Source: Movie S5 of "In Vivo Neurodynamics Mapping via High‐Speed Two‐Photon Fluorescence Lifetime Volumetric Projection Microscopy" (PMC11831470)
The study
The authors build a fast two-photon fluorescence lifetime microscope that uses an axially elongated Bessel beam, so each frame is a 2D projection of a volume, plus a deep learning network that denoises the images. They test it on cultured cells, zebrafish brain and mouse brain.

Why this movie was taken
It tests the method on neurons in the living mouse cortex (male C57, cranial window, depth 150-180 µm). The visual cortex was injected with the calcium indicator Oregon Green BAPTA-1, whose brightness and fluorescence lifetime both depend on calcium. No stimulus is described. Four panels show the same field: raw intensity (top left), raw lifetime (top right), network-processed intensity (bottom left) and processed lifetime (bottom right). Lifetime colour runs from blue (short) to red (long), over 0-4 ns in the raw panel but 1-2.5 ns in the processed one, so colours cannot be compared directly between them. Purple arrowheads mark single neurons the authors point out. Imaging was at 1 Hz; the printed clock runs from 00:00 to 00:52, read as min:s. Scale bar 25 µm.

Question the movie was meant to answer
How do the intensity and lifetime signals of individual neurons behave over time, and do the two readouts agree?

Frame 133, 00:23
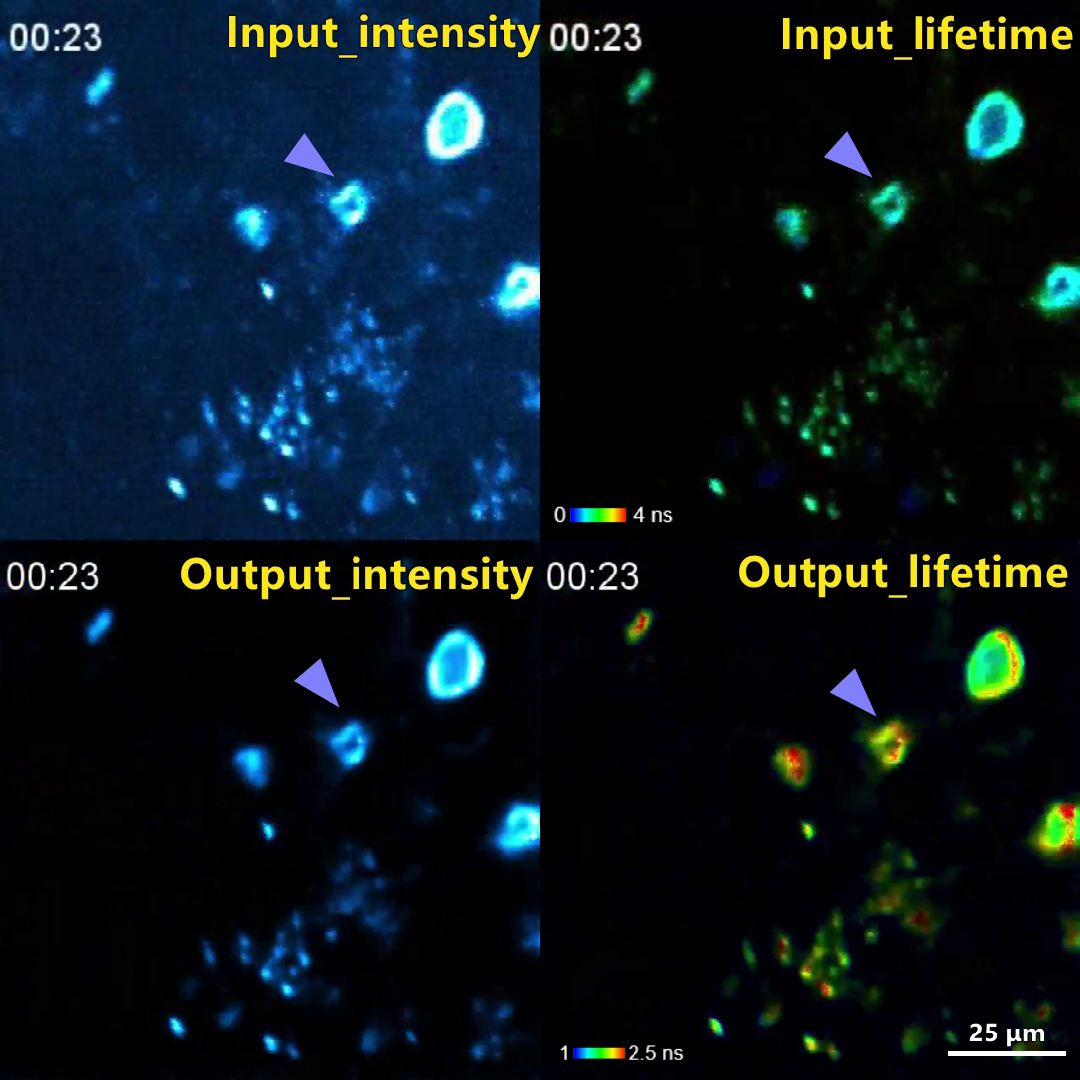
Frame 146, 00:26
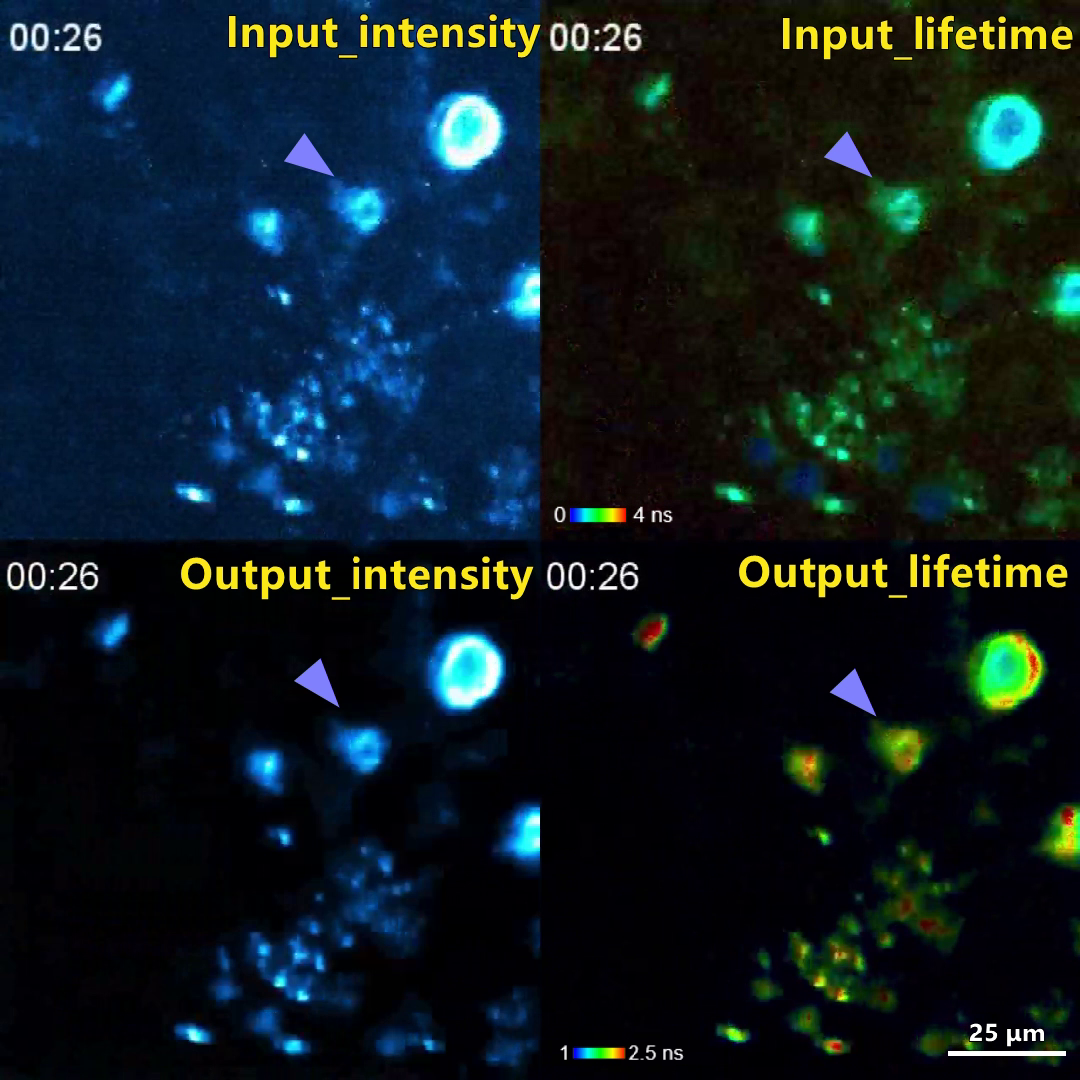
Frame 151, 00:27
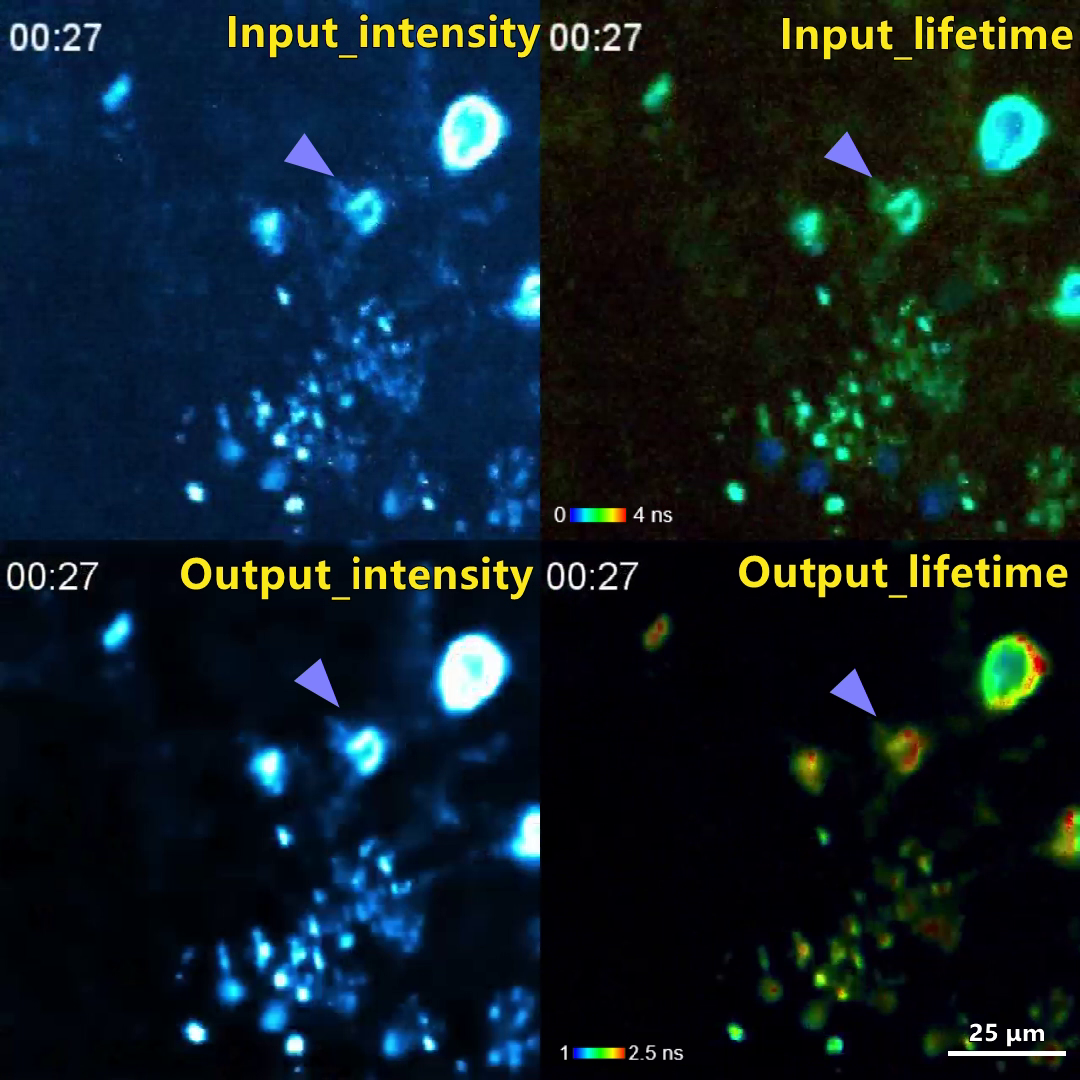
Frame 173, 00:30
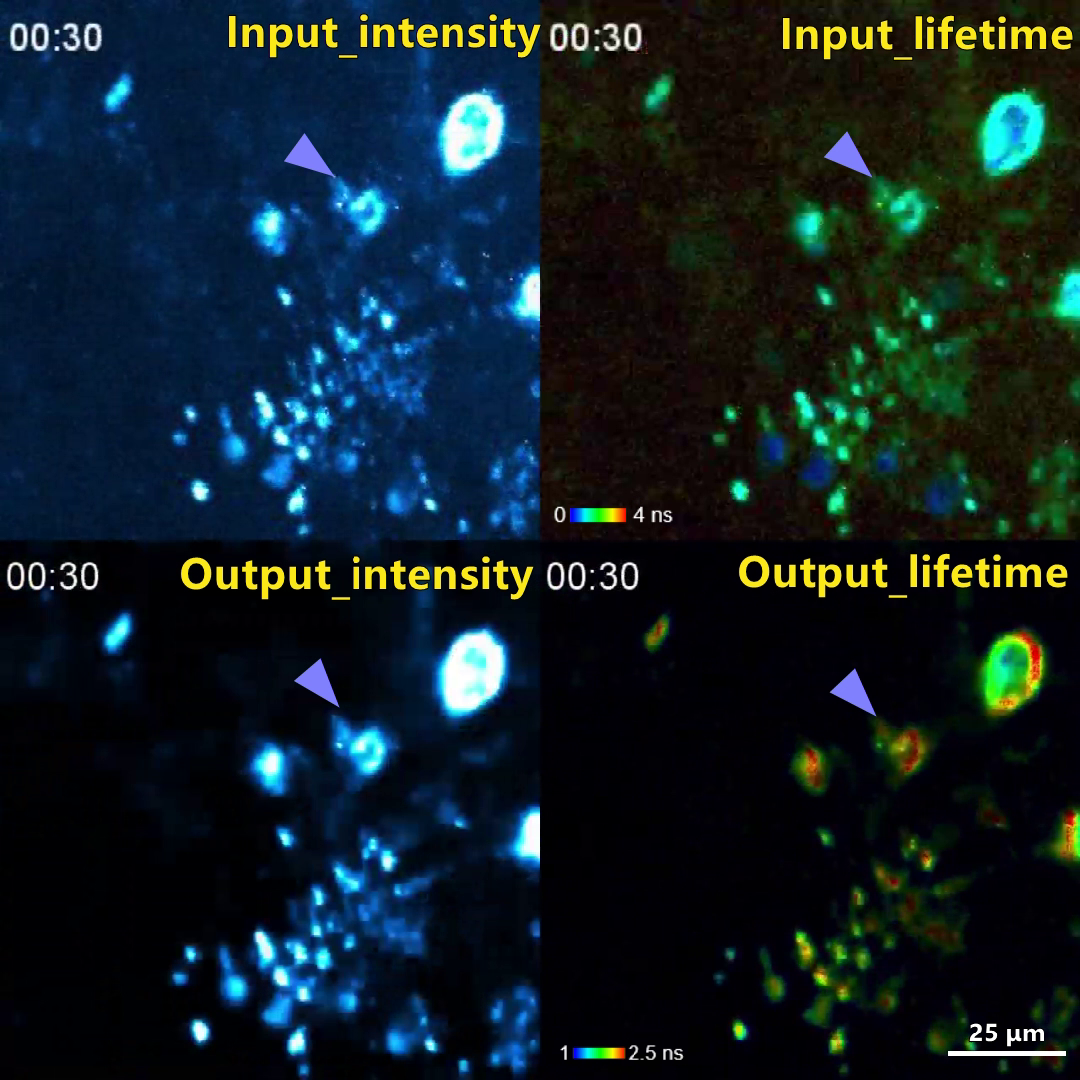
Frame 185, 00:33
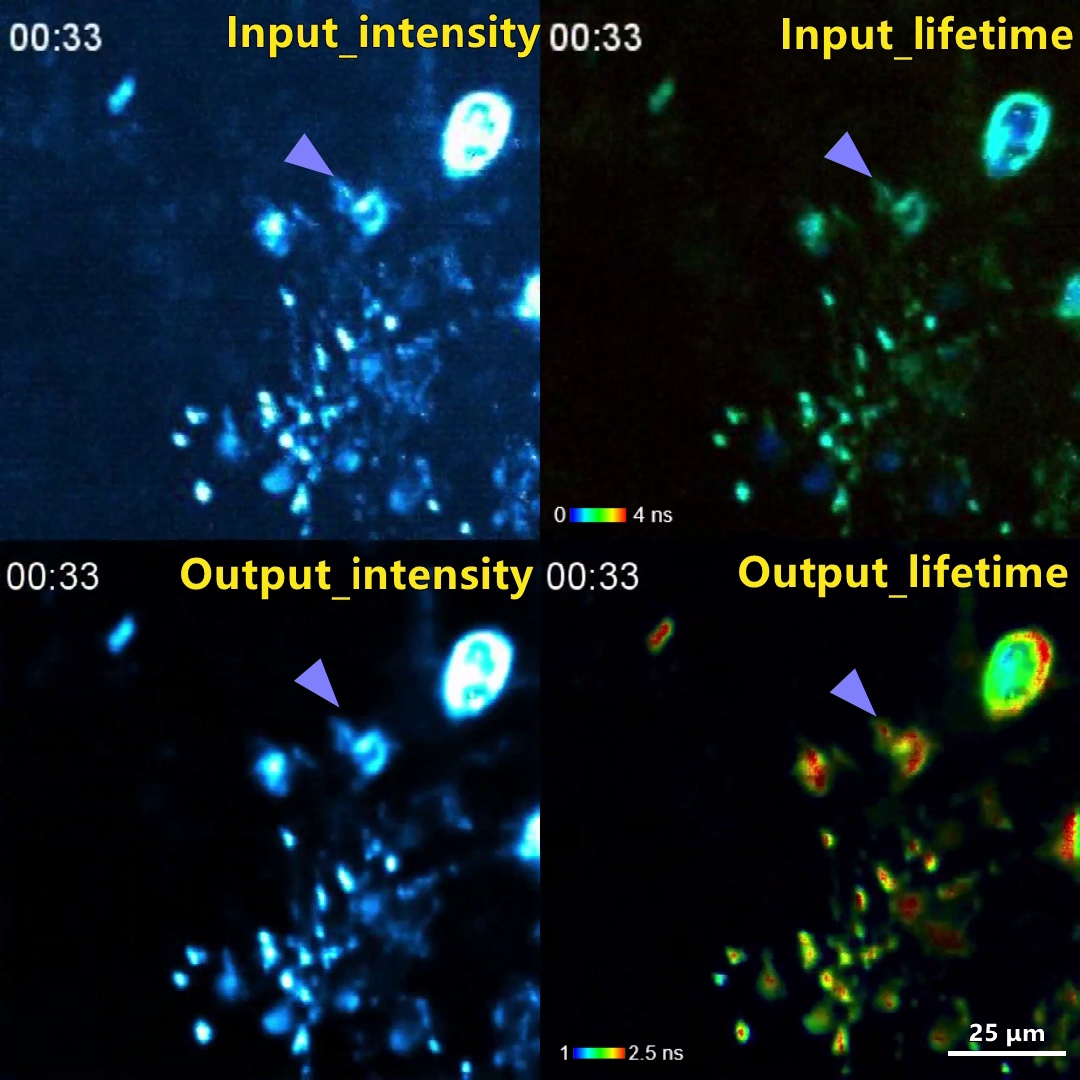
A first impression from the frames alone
The core of one soma gets brighter while its raw lifetime gets shorter, the opposite of a calcium response. Frames: at 00:21-00:24 the core is dimmer than the rim and reads slightly shorter in raw lifetime. By 00:38-00:40 it fills to near rim brightness, while the short-lifetime zone deepens and broadens through 00:52. Established: calcium binding to Oregon Green BAPTA-1 raises both brightness and lifetime, so more light with a shorter lifetime cannot be calcium entry alone. Inference: dye may be accumulating to self-quenching levels, dye may be entering a nucleus whose envelope is failing, a short-lifetime autofluorescent component may be growing in a dying cell, or photon pile-up may be distorting the decay. Pile-up alone does not explain the early frames, when the core was shorter although dimmer.

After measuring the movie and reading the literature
Probably moving focus, not a changing neuron core
One large cell's core seems to brighten while its fluorescence lifetime shortens, but much of the field is replaced as if the focus were moving through the tissue, so the change is more likely one of depth than of time, although a short-lifetime signal in that core remains unexplained.

Not tested, and not testable from this file: z position, decay shape, laser power, nuclear identity and cell viability. The explanation below is therefore an inference from displayed colours and shapes.

The reader saw the core of one large OGB-1-loaded soma brighten while its raw lifetime shortened. In that one cell the lifetime part is present. Core lifetime, read from colour, falls from about 0.95 ns near 00:21-00:24 to about 0.5 ns after 00:44, while the rim holds at 1.1 ns. The brightness part is measurable only early: it rises until about 00:36, then clips. Most shortening comes after clipping, so 'brighter yet shorter' is not shown at one time. The processed lifetime panel does not show the late drop.

The field is probably not one place watched over time. The soma outline grows from 3.6 to 24 um in 52 s, puncta enter and other cells leave. Field correlation falls to 0.13 after 30 source frames, or about 0.3 after sideways registration; the mouse astrocyte movie stays near 0.90 over 30 samples. The x-time views resemble a stack. I infer axial sweep or large drift, about 70%. Two measurements weaken this. The field changes more slowly late, when lifetime falls most: source frame 40 already correlates 0.78 with the last. And the short zone grows 20-fold in area while the outline grows 2.6-fold, which needs a nested compartment or a real or instrumental change in the core.

The short lifetime is not brightness alone. About 4-5 dim bodies read 0.55 ns where other structures of equal brightness read 1.54 ns, though they were selected for being short. Pile-up does not apply to analogue mixing; amplifier overload in clipped pixels stays open. A general nuclear effect has no support from the one arrowed neuron or the one S1 nucleus measured.

A side result concerns Fig 5F. Apparent lifetime rises as structures dim. In the arrowed neuron (1 of 1) it rises from 1.16 to 1.44 ns while the cell dims, and the brightness-lifetime curve of other structures in the same frame predicts this: rho 0.90, residual -0.03 +/- 0.04 ns. Background mixing could therefore produce the rise read as calcium activity. This is correlational, uses the raw panel whereas Fig 5F's range matches processed values more closely, and does not exclude calcium.

The nearest paper opened, PMC7318612, already establishes z-motion as a source of false signal. Verdict: probable depth artefact read as a time course, with a small unexplained spatial residue.

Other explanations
1. Detector or amplifier overload (about 15% as main cause of the late drop; not testable in clipped pixels). Photon pile-up does not apply: detection is analogue mixing. For: the drop follows clipping of the core; correlation of lifetime with raw intensity in the core is negative in some late frames (-0.14, -0.22) and -0.05 at 194. Against: dim bodies are equally short; the core was slightly shorter while dimmer (0.92-0.95 against 1.10-1.12 ns, frames 121-131); lifetime is positively correlated with processed intensity in 12 of 12 frames (0.11-0.86), but that intensity is a network output.
2. A real change inside this cell, such as dye flooding, quenching or death (about 10%). For: late timing with a slower-changing field; bright granules late. Against: does not replace the field or explain the dim bodies. No viability marker.
3. Real swelling (<3%): other objects do not swell together.
4. General nuclear property of OGB-1 (about 20% as identity of the material). Against: arrowed neuron centre minus rim 0.006 +/- 0.047 ns (1 of 1 cell), though its centre may not be a resolved nucleus; S1 nucleus not clearly shorter (1 nucleus).
5. Network artefact: rejected for the raw panel; the processed panel does not show the zone's late drop.

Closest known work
Nearest: PMC7318612 (abstract and key points opened): axial shifts of several microns in two-photon imaging cause intensity fluctuations that need correction. Same: z-motion as false signal. Differs: intensity, synapses, awake mice. Left as new: only this instance, in which a lifetime time course is probably affected; the principle is known.
PMC4622934 (passages opened): two-photon OGB-1 lifetime maps of resting calcium, including in vivo, reported insensitive to dye concentration and focus. Same dye; photon counting. Its legend includes a perinuclear readout; no short-lifetime core in the passages read.
PMC12052397 (passages opened): pile-up in photon counting; detection here is analogue.
PMC8436763 (passages opened): OGB-1 lifetime in axons; no match.
PMC11831470: source paper (opened).

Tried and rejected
Scale bar first misdetected as 501 px, so areas there are wrong; corrected to 118 px. The area-frame fit (r=0.98) is descriptive and does not separate sweep from growth. Arrowed-neuron region in a check was in the wrong place; redone. The 480-540 intensity bin in a check contains the purple arrowheads; not used. Negative lifetimes in a check are colour wrap in red background noise. Pile-up rejected on instrument grounds. Two searches for dye-overloaded or dying neurons with filled nuclei gave nothing relevant; not evidence of absence.

